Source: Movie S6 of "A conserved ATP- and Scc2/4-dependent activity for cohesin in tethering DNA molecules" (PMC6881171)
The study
The authors purify budding yeast cohesin (a protein complex that holds sister chromatids together) and its loader Scc2-Scc4, and use single-molecule methods to test how they act on DNA. There are no cells in this movie.

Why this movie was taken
It is the pulling test in a quadruple-trap optical tweezer. Two λ-DNA molecules (48.5 kb, about 16 µm each) are held by four trapped polystyrene beads (4.42 µm across): DNA1 between beads 1 and 2, DNA2 between beads 3 and 4. Beforehand the DNAs were crossed, incubated for 60 s with 1 nM cohesin, 2.5 nM Scc2-Scc4 and 1 mM ATP, then returned to parallel, to give a pair linked by a cohesin bridge. Bead 3 is then moved down in y, away from beads 1 and 2. Green shows DNA stained with SYTOX Orange (50 nM, 300 mM NaCl); the beads appear as large green discs. Beads are not numbered in the frames. Frame interval, scale and the stage of the pull at which the file starts are not stated.

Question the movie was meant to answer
What happens to the two DNAs, their attachments and the link between them when one bead is pulled away?

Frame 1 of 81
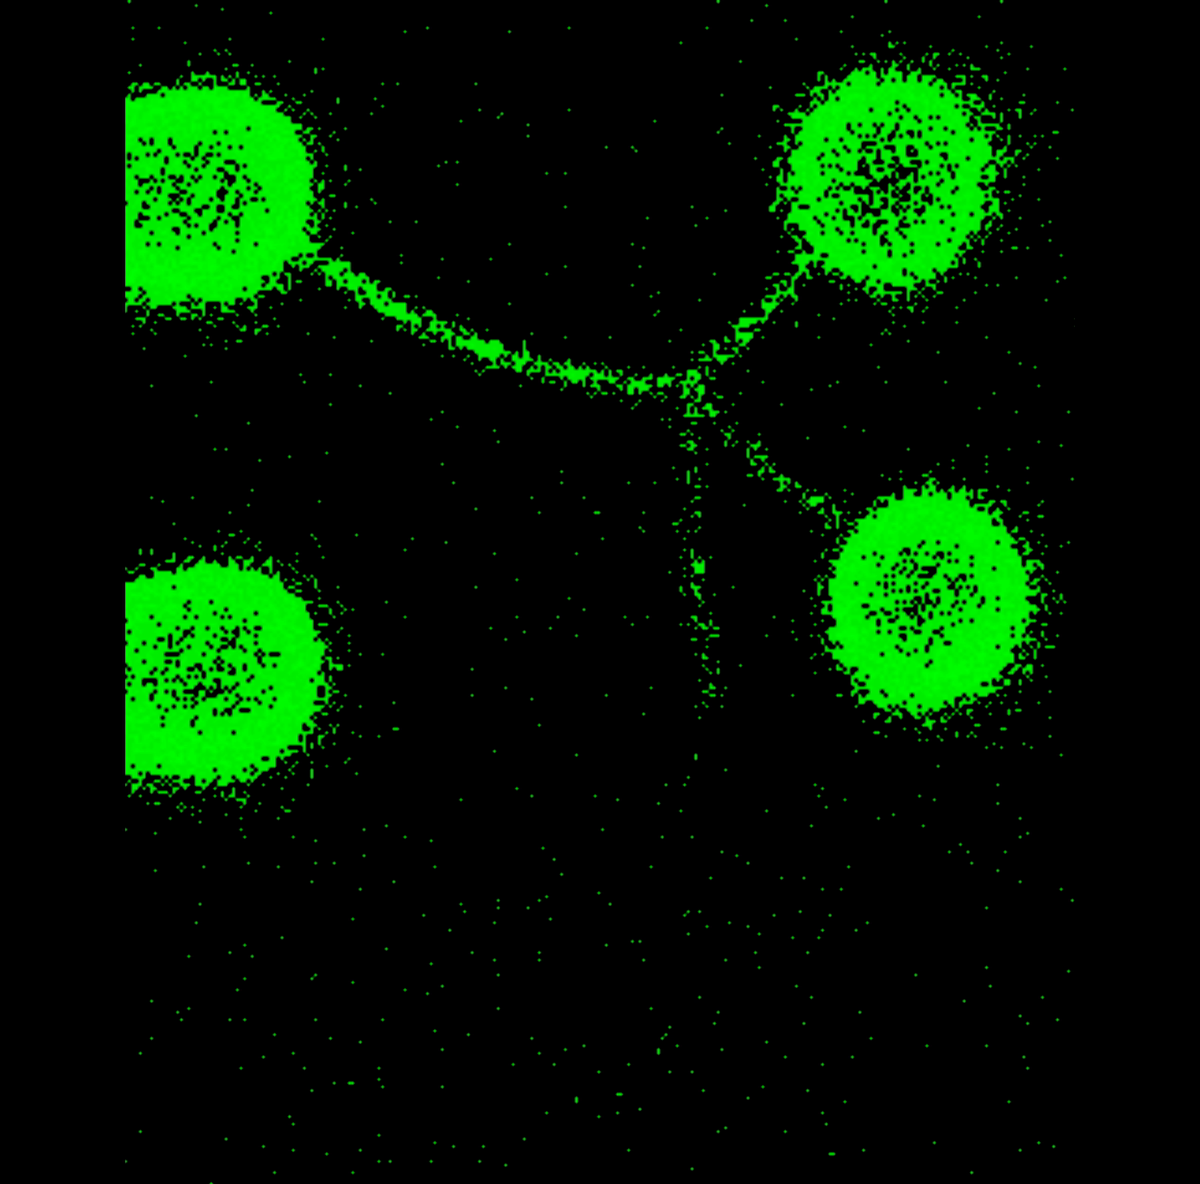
Cohesin is a ring-shaped ATPase complex that holds sister chromatids together in cells, and Scc2-Scc4 helps load it onto DNA. Here the question is mechanical: when one bead is pulled away, what gives first, the cohesin bridge, the DNA or a DNA-bead attachment? Cohesin is unlabelled, so its bridge must be inferred from where the SYTOX Orange-stained DNAs stay joined.

DNA1 still spans the upper two beads, but is drawn down into an asymmetric V. At its vertex it meets two fainter arms: one runs to the lower right bead, while the other hangs downward and fades out without reaching a bead. No DNA reaches the lower left bead. The simplest reading is that DNA2 has already lost its left-hand connection, by detachment or breakage, while the link to DNA1 survives.

Using the beads as a scale, the two lower arms total roughly 11 to 12 µm, plausible for a relaxed, largely intact λ-DNA and favouring end detachment over a break mid-molecule. The dimness of the hanging arm fits a mobile free end. DNA1's smoothly bowed left arm suggests low tension; flow probably bends it and extends the free arm. One frame cannot show when the end was lost, or exclude simple entanglement as the link.

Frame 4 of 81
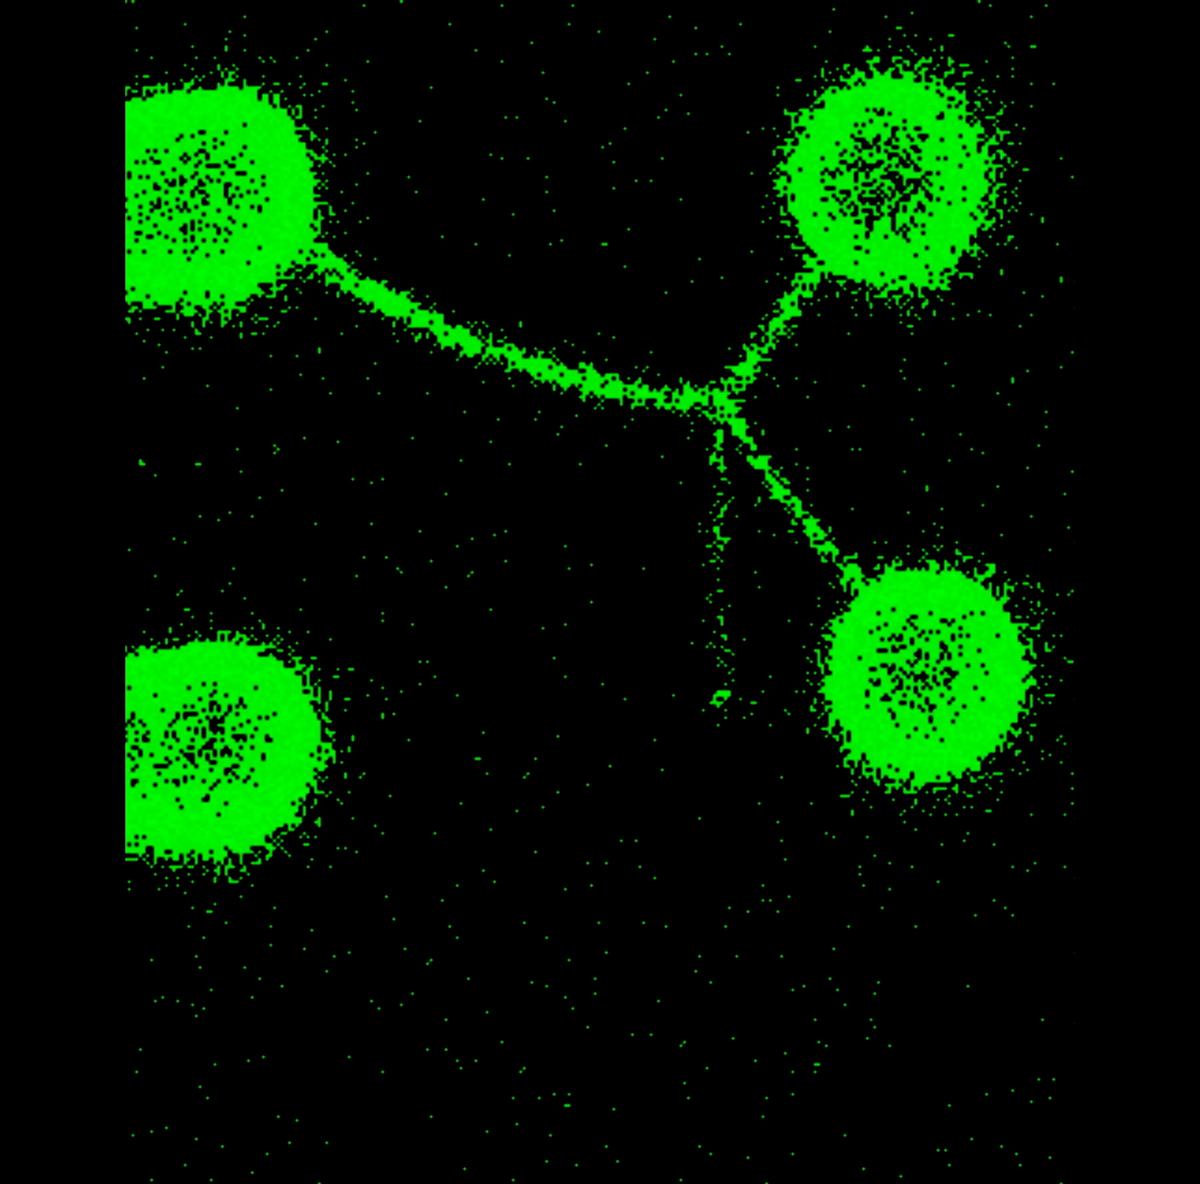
The link between the DNAs holds and transmits force: both lower beads have moved about 1.5 µm away from DNA1's beads, and the joined vertex has followed by roughly 0.8 µm, down and toward the right-hand beads. DNA2's bead-attached arm now looks continuous and straighter, as expected when a slack polymer loses its thermal wobble under tension, while its other arm still hangs dim and free.

The link may also be sliding. DNA2's attached arm has lengthened by about 0.5 µm while the free arm seems to have shortened by a similar amount, its tip staying at nearly the same level. That would fit DNA2 being drawn through the link toward its bead, as a ring-like tether could allow. DNA1's left arm also spans more distance while its right arm does not. These shifts are small, however, and removal of slack plus tip fluctuations could explain them. Neither the link nor the three remaining bead attachments has failed.

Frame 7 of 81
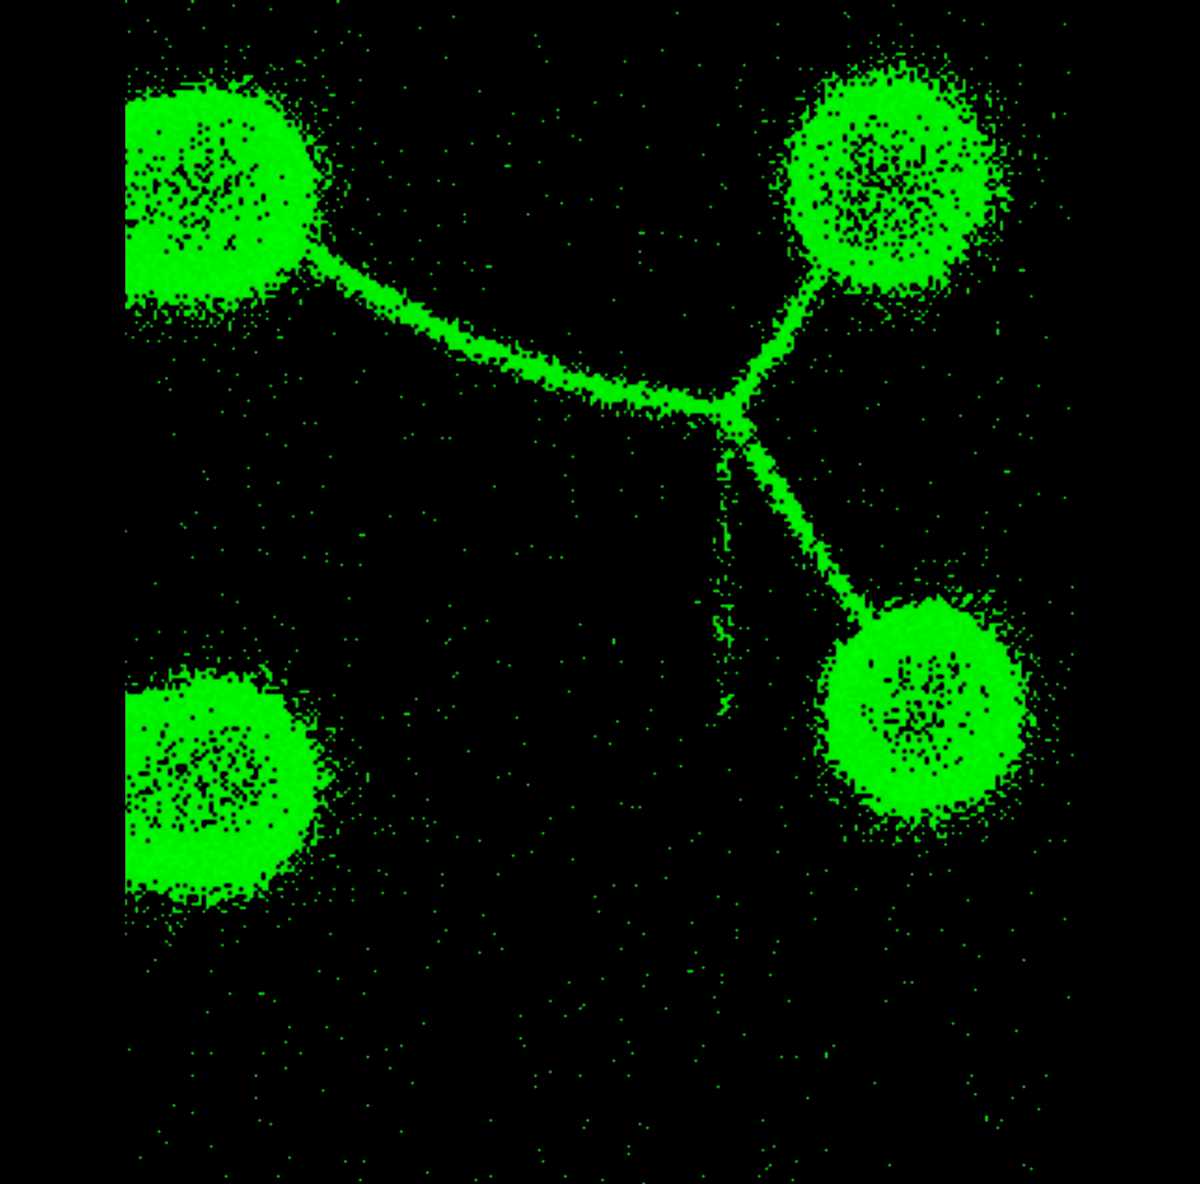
The link still holds, and most of this pull is taken up between it and DNA2's bead. The lower beads move about 0.7 µm farther from DNA1, but the junction follows by only about 0.2 µm. The bead-attached arm spans roughly 0.3 µm more, turns more toward the pull, and looks brighter and more continuous, as expected if tension is suppressing its thermal motion and keeping it in focus. DNA1 yields little: its left arm gains perhaps 0.2 µm and stays bowed, while its right arm is almost unchanged.

Nothing here adds to the sign of DNA2 sliding through the link in the previous step. Its free arm has not measurably shortened, and its tip hangs as far below the junction as before. The attached arm is therefore probably giving up stored slack, although a fluctuating free arm could hide a small amount of sliding. The free arm's steady downward trail again suggests flow. All three remaining bead attachments survive, but the frames cannot distinguish a cohesin bridge from an entanglement.

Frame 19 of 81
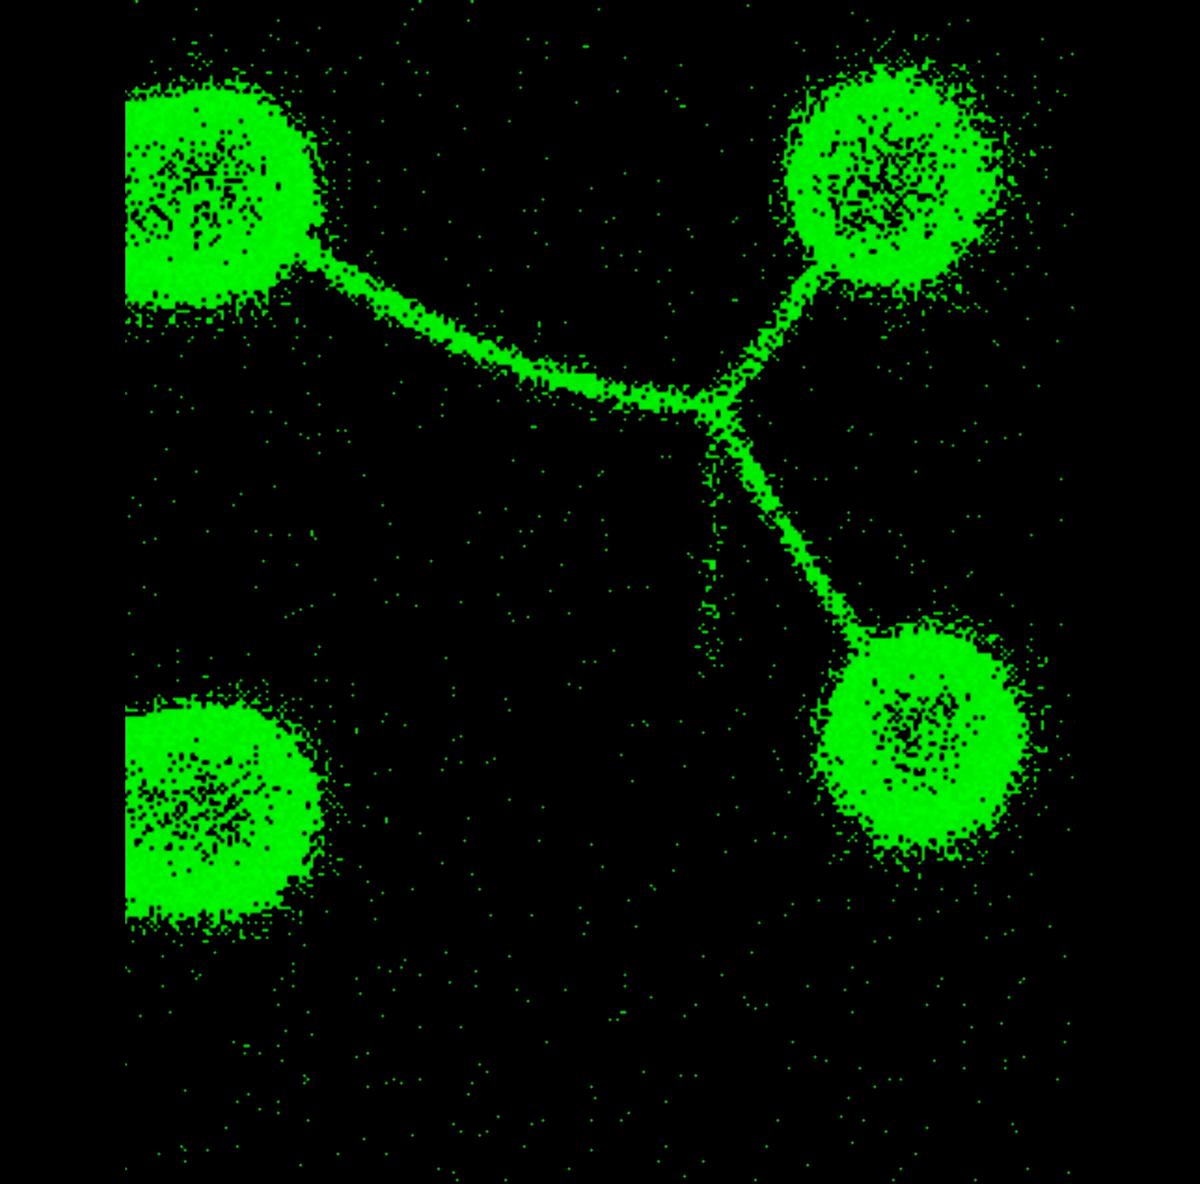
The link probably lets DNA2 slip through it without letting go. DNA2's free arm shortens from about 6.4 to 5.5 µm while its bead-attached arm gains about 0.6 to 0.7 µm, so most of what leaves one arm appears in the other. The timing is informative: the lower beads make most of their further 0.5 µm move early and then stop, yet the free arm keeps shrinking, the attached arm keeps growing, and the junction drifts slightly back up and toward the left bead. If the tensioned arm draws DNA from the free end through the link, it relaxes, and DNA1 can pull the junction back. In other single-molecule work cohesin slides almost freely along DNA and comes off a cut end (PMC11377297), consistent with a ring holding DNA topologically, but a loose entanglement could slip too. The free arm does not fade as it shortens, so loss of a dim tip explains little, although recoil of that tip could explain some.

DNA1's left arm loses roughly 0.3 µm while its right arm gains at most 0.1 µm, so DNA1 is mainly recoiling slightly, with no clear sign of the link moving along it. All three bead attachments hold.

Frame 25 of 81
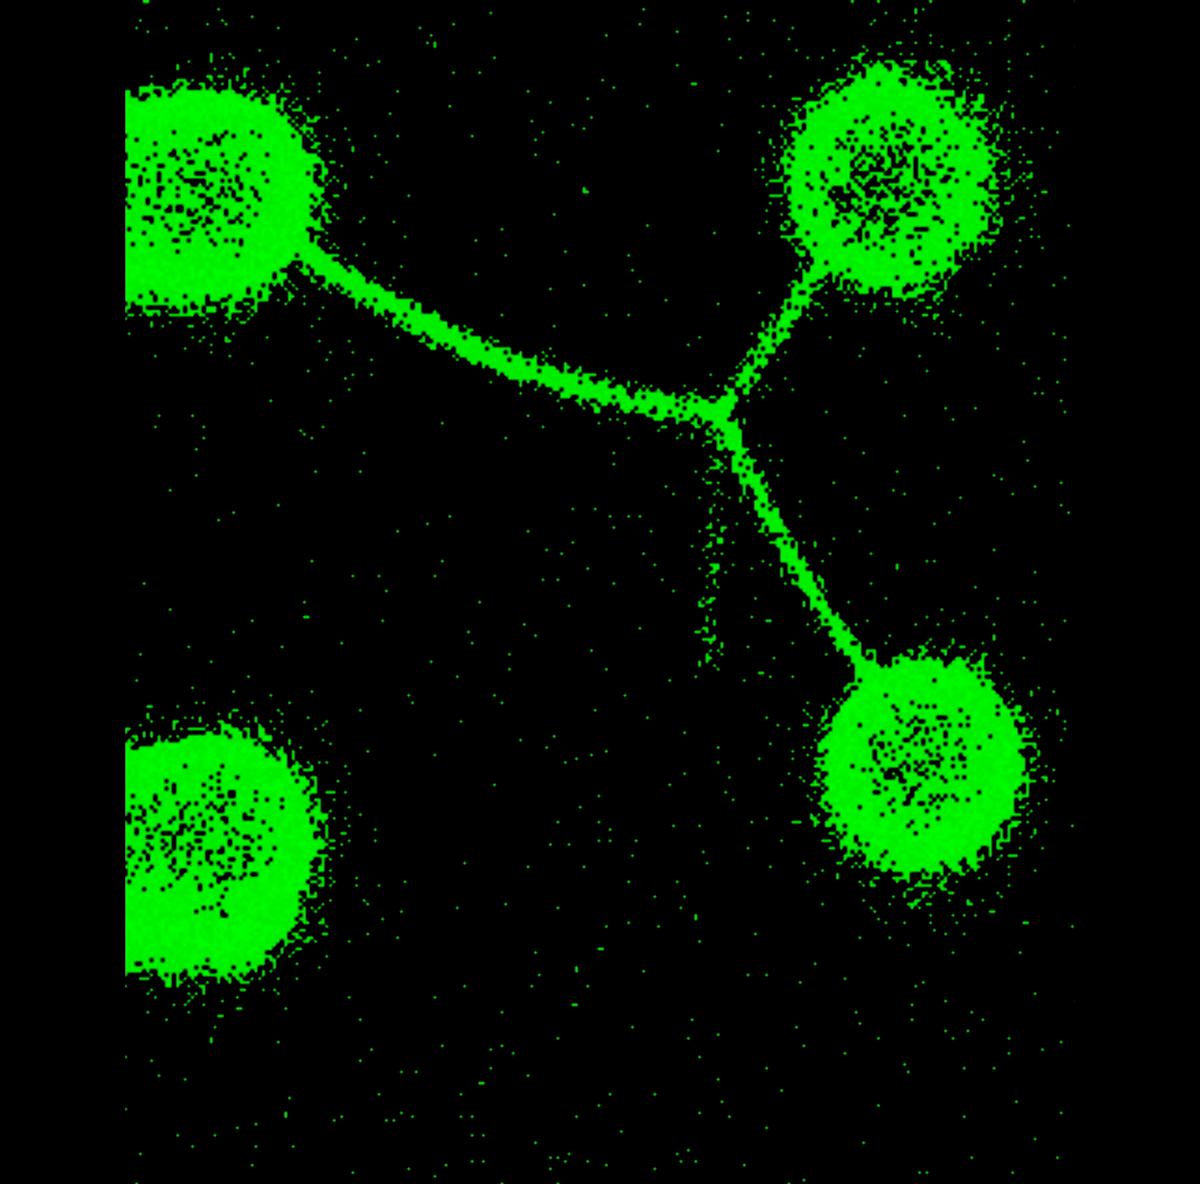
The link survives another stage of pulling, but DNA2's slip through it slows. The lower beads move about 0.6 µm farther from DNA1, mostly late in the interval, and the junction follows by only about 0.1 µm. DNA2's bead-attached arm therefore absorbs most of the displacement, lengthening by roughly 0.4 µm. Its free arm shortens by only about 0.1 µm and the dim tip stays nearly level. Most of the attached arm's gain is therefore probably stored slack being drawn out, though some DNA may still pass through the link.

The attached arm remains slightly bowed, which suggests modest tension. Little of the pull reaches DNA1: its left arm ends with the span it began with, and its right arm gains 0.1 µm at most. An arm of DNA2 that yields, by slack or by slipping, would limit the force passed on in this way. The free tip is hard to locate, so a little more slip is possible, and neither a cohesin ring nor a loose entanglement is excluded. All three bead attachments hold.

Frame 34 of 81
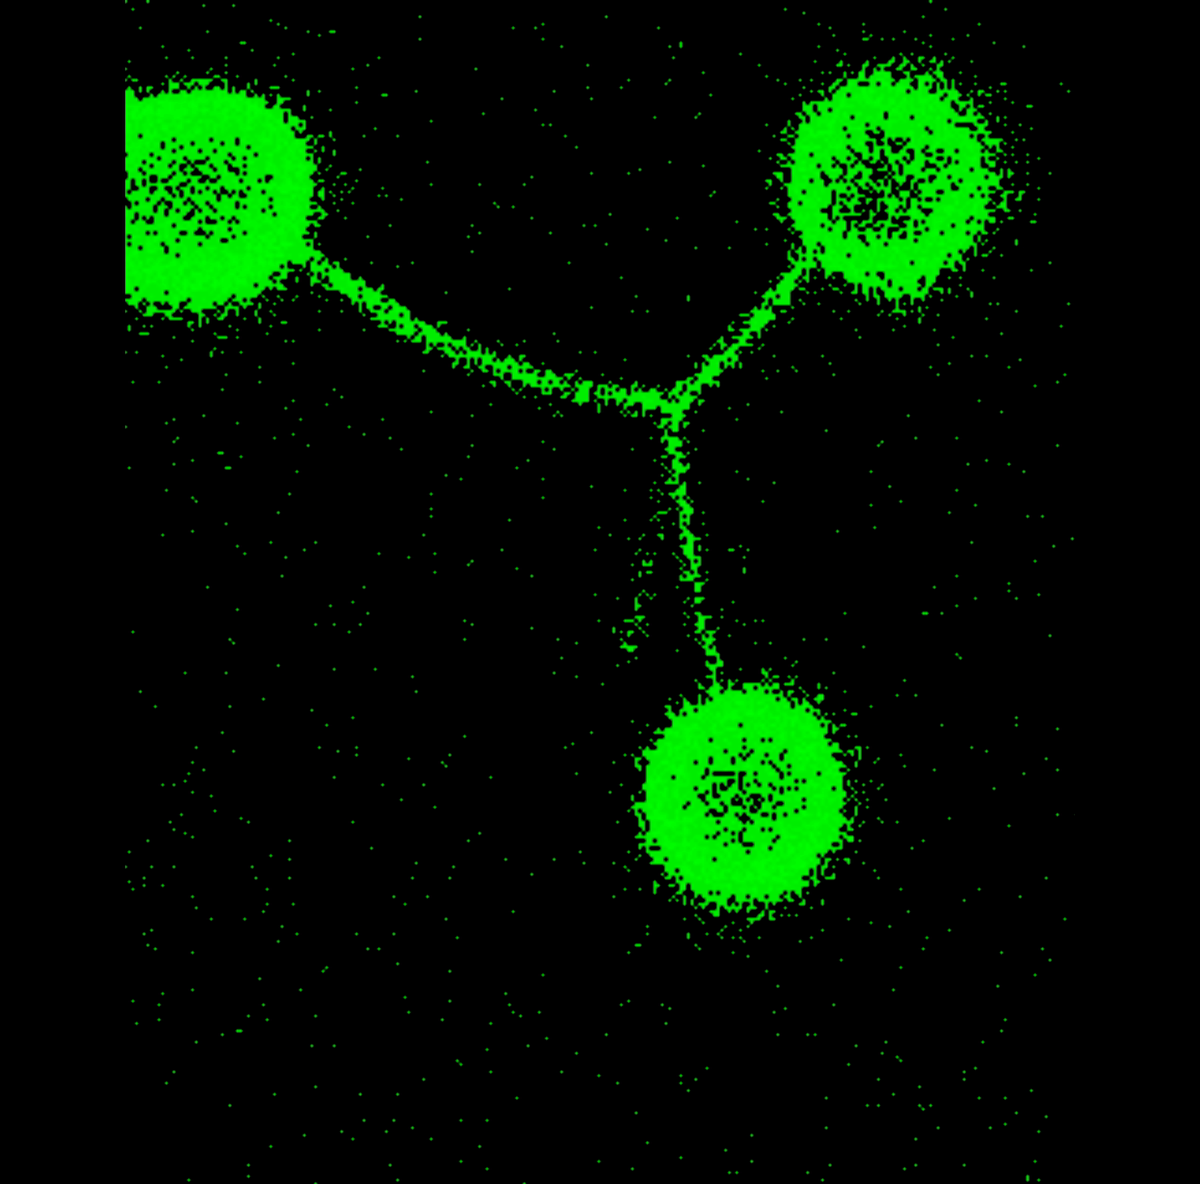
The link survives a change in pull direction and lets DNA2 drag the junction along DNA1's span. The lower beads first move about 0.6 µm farther away, slightly lengthening DNA2's attached arm. Late in the interval, the lower right bead swings nearly 4 µm leftward and the lower left bead leaves view, probably because the pair is moved together. The junction follows by only about 1 µm.

DNA1's left arm shortens by roughly 1 µm while its right arm gains about 0.5 µm. The link may therefore slide along DNA1. Their combined span falls, however, so DNA1 has also relaxed, and returning slack could account for much of the change; the left arm remains bowed. DNA2's attached arm becomes shorter and dimmer, consistent with lower tension and more thermal motion, though focus could contribute.

DNA2's free arm swings leftward but stays about 5 to 5.5 µm long, so this interval adds no clear support for DNA2 slipping through the link. The three visible bead attachments hold; entanglement remains possible.

